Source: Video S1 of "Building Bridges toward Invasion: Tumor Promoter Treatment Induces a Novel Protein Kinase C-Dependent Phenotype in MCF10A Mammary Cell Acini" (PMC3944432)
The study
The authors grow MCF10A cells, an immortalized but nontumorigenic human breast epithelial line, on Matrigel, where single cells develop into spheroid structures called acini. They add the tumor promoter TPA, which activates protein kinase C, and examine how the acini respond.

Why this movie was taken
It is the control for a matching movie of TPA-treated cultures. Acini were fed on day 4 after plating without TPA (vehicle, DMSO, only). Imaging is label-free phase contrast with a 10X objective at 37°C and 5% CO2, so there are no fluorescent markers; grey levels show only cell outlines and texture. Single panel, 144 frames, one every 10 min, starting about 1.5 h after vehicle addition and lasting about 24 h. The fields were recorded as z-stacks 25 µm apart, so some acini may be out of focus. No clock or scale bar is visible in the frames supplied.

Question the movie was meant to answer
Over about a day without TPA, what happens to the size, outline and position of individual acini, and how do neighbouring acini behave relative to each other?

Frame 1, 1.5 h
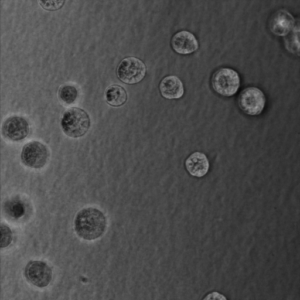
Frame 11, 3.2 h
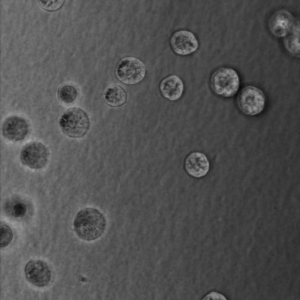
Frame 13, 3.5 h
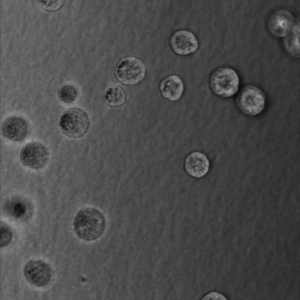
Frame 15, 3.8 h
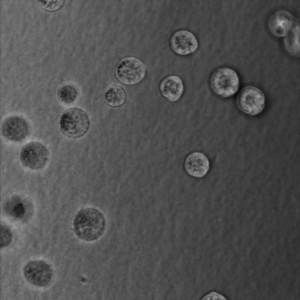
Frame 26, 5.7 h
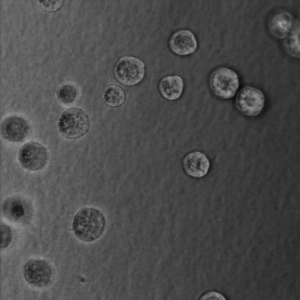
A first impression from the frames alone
The link skips a nearer acinus and joins two that are farther apart. Frames: at 1.5 h the small rotating acinus is closer to both the topmost and the large acinus than these are to each other. Read roughly from the sheets, the gaps to it are about half to two thirds of the gap that is later bridged. Yet the two farther acini grow facing points and a strand, while the nearer one stays round with no strand for the whole day. Projected distance therefore does not decide which acini link. Inference: a turning surface may not hold a matrix fiber or protrusion long enough to reinforce it, or the matrix already had a fiber along only one axis. Depth is unknown, so the small acinus could be farther away in z.

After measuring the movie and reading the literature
A strand joins two acini, skipping a nearer one
In one untreated culture, the only clear strand seen joined two breast-cell spheres although a third, slowly turning sphere lay closer to both and stayed unlinked all day, so in this one case distance as seen from above did not decide which spheres connected.

The needed tests of cause cannot be run here: there is no z-stack, no matrix label and only one control field. What can be said concerns one strand.

In that field, 1 of 1 clear strand bypassed a nearer acinus. The topmost acinus and a large one are joined across a gap that began at 33.7 px, although a smaller acinus lay 22.7 px from the first and 18.3 px from the second. The first reader's estimate of half to two thirds is right. The small acinus has no visible strand to the end.

The strand has an order. From frame 46 the top acinus always points toward the large one. A line between them is clearly brighter than background from frame 49, about 9.5 h, and the large acinus's answering point is marked by frame 69. Their centres then come closer by about 9 px overall, while the small acinus stays put. This looks like one protrusive acinus whose site faces one neighbour, which responds. Tension is inferred. The small acinus was not wholly inert: for some hours its slight bulge lay toward the large acinus in two thirds of frames, then stopped.

Does turning explain the exclusion? The small acinus turns at least 4 degrees in two thirds of early frame pairs, the linked acini in none, with an estimator that recovers imposed turns. But none of three turners and only two of six non-turners formed a strand, which tells nothing. Under TPA all ten measured acini turned little, and a pair 11.8 px apart still failed to link. No older fibre on the linked axis rose above background, though phase contrast could miss one. Depth remains open: focus appearance puts the small and top acini level, but the measure follows position across the field.

The TPA movie gives weak support. Two of five links in one cluster joined pairs that started farther apart than an unjoined pair, but one tail ends between two acini and the other gap difference had nearly closed when the strand formed.

The source paper prints this exact group in Fig. 4D and calls the strand a rare control protrusion without aggregation. It also says TPA protrusions are not directed only at close neighbours. It does not measure the gaps or discuss the skipped acinus or turning in the passages read. The finding is a correct small detail of a published picture. The rotation idea is untested rather than excluded.

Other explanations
1. Turning prevents linking (about 15%). For: S turns and T and L do not, before the strand is clear; 0 of 3 turners (S, Iso, l) formed a strand. Against: only 2 of 6 non-turners did (T, L; not P1, P2, Big, LL), and 0/3 versus 2/6 is uninformative. S turned yet kept a weak bulge toward L for hours. All 10 TPA acini measured turned little (0.2-1.9 deg per frame), yet A and W, 11.8 px apart, did not link.

2. A pre-existing fibre on the T-L axis only (about 10%). Against: in frames 1-35 T-L ridge contrast (3.3-3.7) was not above T-S (2.7-4.8) overall, and was within or near background. A second template gave T-L 5.9 against T-S 4.6 at frame 1, but background reached 6.4. Phase contrast could miss a thin fibre.

3. S lies in another plane (about 15%). Against: S and T share a defocus signature (interior 16.3 and 16.3; ring -11.7 and -12.6) while the linked L differs (3.9; -3.3). But interior brightness follows x with r = 0.99, so it is not a trustworthy depth measure.

4. Drift, focus or splicing: no sign that these set the gap order.

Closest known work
PMC3944432 (source, opened) is the nearest: same acini, same strand, and the statement that TPA protrusions are not aimed only at close neighbours. What is left as new is only the measurement that the control strand bypassed a nearer acinus, and that this acinus was turning.

PMC3972096 (opened passages): MCF10A in collagen/Matrigel; fibres align around protrusions and neighbours tend to join; tension is proposed to act over long range; rotation of acini is mentioned as known. Differs: joining goes with ducts in collagen-rich gels. No nearest-neighbour test in the passages read.

PMC4366230 (opened passages): tumorigenic aggregates joined by a facilitator cell and an answering probe cell that then contract, similar to T leading and L answering. Differs: reports that MCF-10A aggregates do not coalesce or probe the space between them.

PMC8394122 (abstract only): actin microspikes as precursors of longer protrusions in MCF10A acini; no pairing.

Remembered papers on mechanically interacting acini and on acinar rotation were searched for but not retrieved: leads, not tests.

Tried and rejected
The first segmentation included the dark halo and shortened the gaps, so it was replaced by edge outlines; the gap order was the same. The first run of that script returned no output and was repeated. The chord-search ridge score is contaminated by acinus edges, so a fixed-line score with 12 background placements was used, then a corridor-midpoint template with 36. An early fibre (frames 1-6, 2.8-3.0) was rejected because background reaches 2.7-2.8 and the signal then vanishes. My earlier wording that S's bulge merely wanders was dropped after a check. P values for texture correlation are not relied on, as successive frames are not independent. The focus proxy was downgraded. Outlines of P1, P2, l and early L are incomplete and not relied on beyond L's facing edge.

